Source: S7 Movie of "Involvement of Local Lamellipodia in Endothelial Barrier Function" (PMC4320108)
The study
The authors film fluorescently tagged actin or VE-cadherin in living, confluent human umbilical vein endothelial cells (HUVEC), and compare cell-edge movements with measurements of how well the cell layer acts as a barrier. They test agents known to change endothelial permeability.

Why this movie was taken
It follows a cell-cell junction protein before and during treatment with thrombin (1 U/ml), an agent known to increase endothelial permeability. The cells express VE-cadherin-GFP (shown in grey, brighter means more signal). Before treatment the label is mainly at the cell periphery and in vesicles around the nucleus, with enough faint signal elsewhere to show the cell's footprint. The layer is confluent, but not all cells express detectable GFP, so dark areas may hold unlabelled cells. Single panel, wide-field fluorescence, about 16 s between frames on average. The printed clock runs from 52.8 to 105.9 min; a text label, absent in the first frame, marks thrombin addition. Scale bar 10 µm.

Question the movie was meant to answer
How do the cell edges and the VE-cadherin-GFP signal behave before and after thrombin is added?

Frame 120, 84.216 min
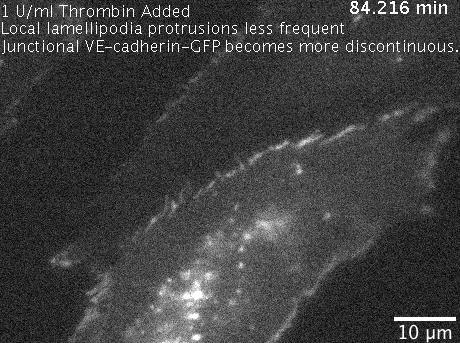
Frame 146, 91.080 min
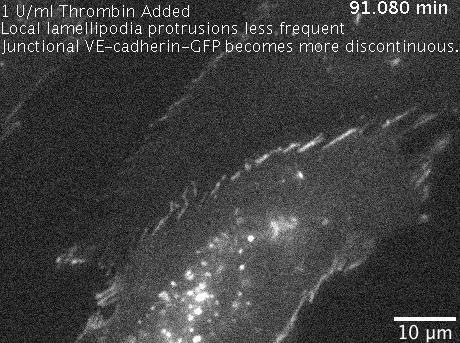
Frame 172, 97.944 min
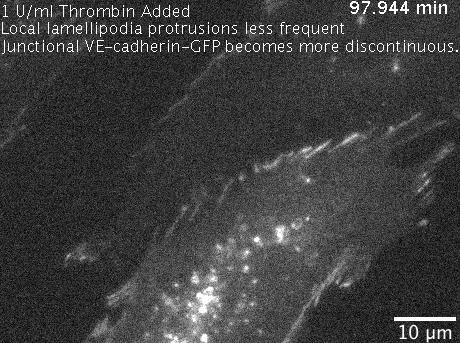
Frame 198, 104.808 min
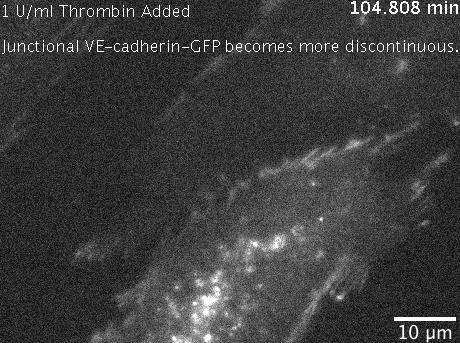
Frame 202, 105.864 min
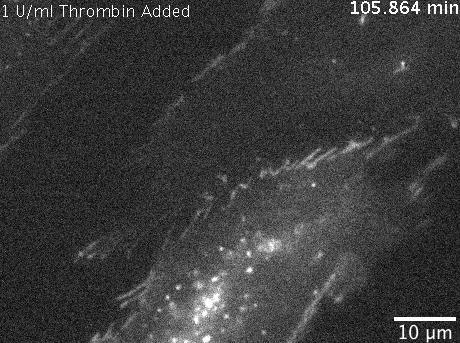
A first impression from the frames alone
The cell body withdraws behind VE-cadherin strands that stay near the old border. The frames show a dark wedge opening behind the tip and then behind the end border, while short parallel cadherin bars stay outside the edge of the cell's faint footprint and move inward by less. Inference: the bars sit on thin membrane tethers held by neighbours, or are cadherin-rich remnants left on or torn into the neighbours. Remnants would mean that retraction can strip cadherin from a cell, a loss route separate from endocytosis. Wide-field GFP cannot tell thin attached membrane from detached fragments.

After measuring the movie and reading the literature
Cell retracts, leaving cadherin strands across the gap
In one thrombin-treated vessel-lining cell, the body shrank back from its tip while rods of the adhesion protein VE-cadherin lagged near the old border, and both rods tested first looked joined to the cell, though one thread later faded away.

What cannot be tested comes first. There is one thrombin movie of this marker and no membrane dye, neighbour label, photobleaching or tracer. Cause, membrane continuity and leak are therefore untested, and one attachment test turned ambiguous late in the movie.

The observation is real, measured in one cell. The central cell's faint VE-cadherin-GFP footprint fills its tip up to a bright border. A dark slot opens behind the tip by frames 85-90, earlier than stated, and reaches about 40 µm² by frame 187. Its grey falls to that of unlabelled areas while the nearby body stays bright. Blurring sharp frames does not reproduce it.

Between frames 109 and 187 the footprint edge withdraws 6.0 µm and the end-border bars 1.6 µm: 0.28 against 0.087 µm/min. A second bar, followed over frames 139-187, also lags. Both are compared with the edge in the same frames, so drift is not the cause. Two sites in the upper labelled cell look similar by eye. Baseline frames show only small notches, and the S1P movie no wedge.

Tethers or torn remnants? Two bars stood clear enough to test, and both show a ridge to the body for most of the period. The inner top strand stands 13-23 grey levels above its brighter flank in frames 121-180, where the same search in empty wedge finds nothing. The outer end bar's link is 69 at its dimmest against 45-47. Against this, the strand fades and is undetectable by frames 198-202 as sharpness also falls, and the outer bar's link becomes ambiguous. Thinning, focus, merging and breakage all fit. A spot brightening at the strand's far end is not a deposit: it enters from the image edge. The movie shows no cadherin left on a neighbour.

Two corrections: the top bars face a labelled cell, and the tip had advanced about 4 µm first, so part of the wedge opens in new ground.

The paper partly covers this, reporting discontinuous belts and filopodia-like VE-cadherin structures left after lamellipodia. Fig 4B, the figure from this movie, stops short of the tip. The nearest paper, PMC2845098, already reports discontinuous HUVEC junctions arising when one border retracts and leaves finger-like protrusions. What is left is a thrombin example with rates, in one cell.

Conclusion: retraction leaving initially attached junctional strands, about 70% for the two bars tested; stripping of cadherin is unsupported though not excluded.

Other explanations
1. Strands break and leave cadherin remnants on neighbours: about 12%. For: strand 2 is lost at the end (1 of 2 strands), and the outer bar's late link is ambiguous. Against: ridges for most of the period; no remnant of strand 2 is seen where it was. A bright spot at its far end rises from about 88 to 134 at f187-192, but frames show it entering from the image edge from about f176, so it is not evidence of a deposit.
2. A sheet of the cell too thin for GFP still fills the wedge: about 12%. For: wedge grey is sometimes 1-3 units above background. Against: nearly equal to unlabelled areas while the body stays 64-68. No membrane label, so not excluded.
3. Defocus, bleaching or drift makes the wedge: under 3%.
4. Unlabelled neighbour moving in versus an open hole: cannot be separated; affects whether the wedge could leak, not the retraction.

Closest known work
Nearest: PMC2845098 (Millán 2010, passages opened): in live HUVEC, discontinuous adherens junctions usually appear as one border retracts relative to the other, leaving a finger-like protrusion, and disappear when the border extends back. Same: retraction leaves finger-like junctions. Left as new here: a thrombin example with a measured edge-to-bar rate difference and a strand followed until it fades, in one cell.
PMC4947187 (pacsin2, passages opened): thrombin induces focal adherens junctions; unbalanced pulling moves them toward the pulling cell. Same: bars displaced with the pulling cell. Differs: no body withdrawal behind them in the passages read.
PMC3946293 (trans-endocytosis, passages opened): whole VE-cadherin complexes pass to a neighbour under unequal actomyosin force; the stripping idea is therefore not new in principle.
PMC7815704 (review, passages opened): interrupted VE-cadherin after thrombin; lamellipodia close gaps.
PMC3308691 could not be opened; recalled lead only.

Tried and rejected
Defocus as cause of the wedge: rejected by blurring sharp frames. Bleaching: rejected, body level stable. Start at f120: corrected to about f85-90. 'Unlabelled neighbours' for all bars: corrected. Single kymograph threshold and fixed-zone dark count: contaminated by bars and by area initially outside the cell. Upper-cell left-corner distance: failed, the brightest-pixel search jumped between structures; left-margin profiles were not reduced to a bar-to-edge number. Vertical-column bar tracing was confused by tilt, so a fitted line was used. End-spot brightening as a torn-off deposit: rejected, the spot enters from the image edge.

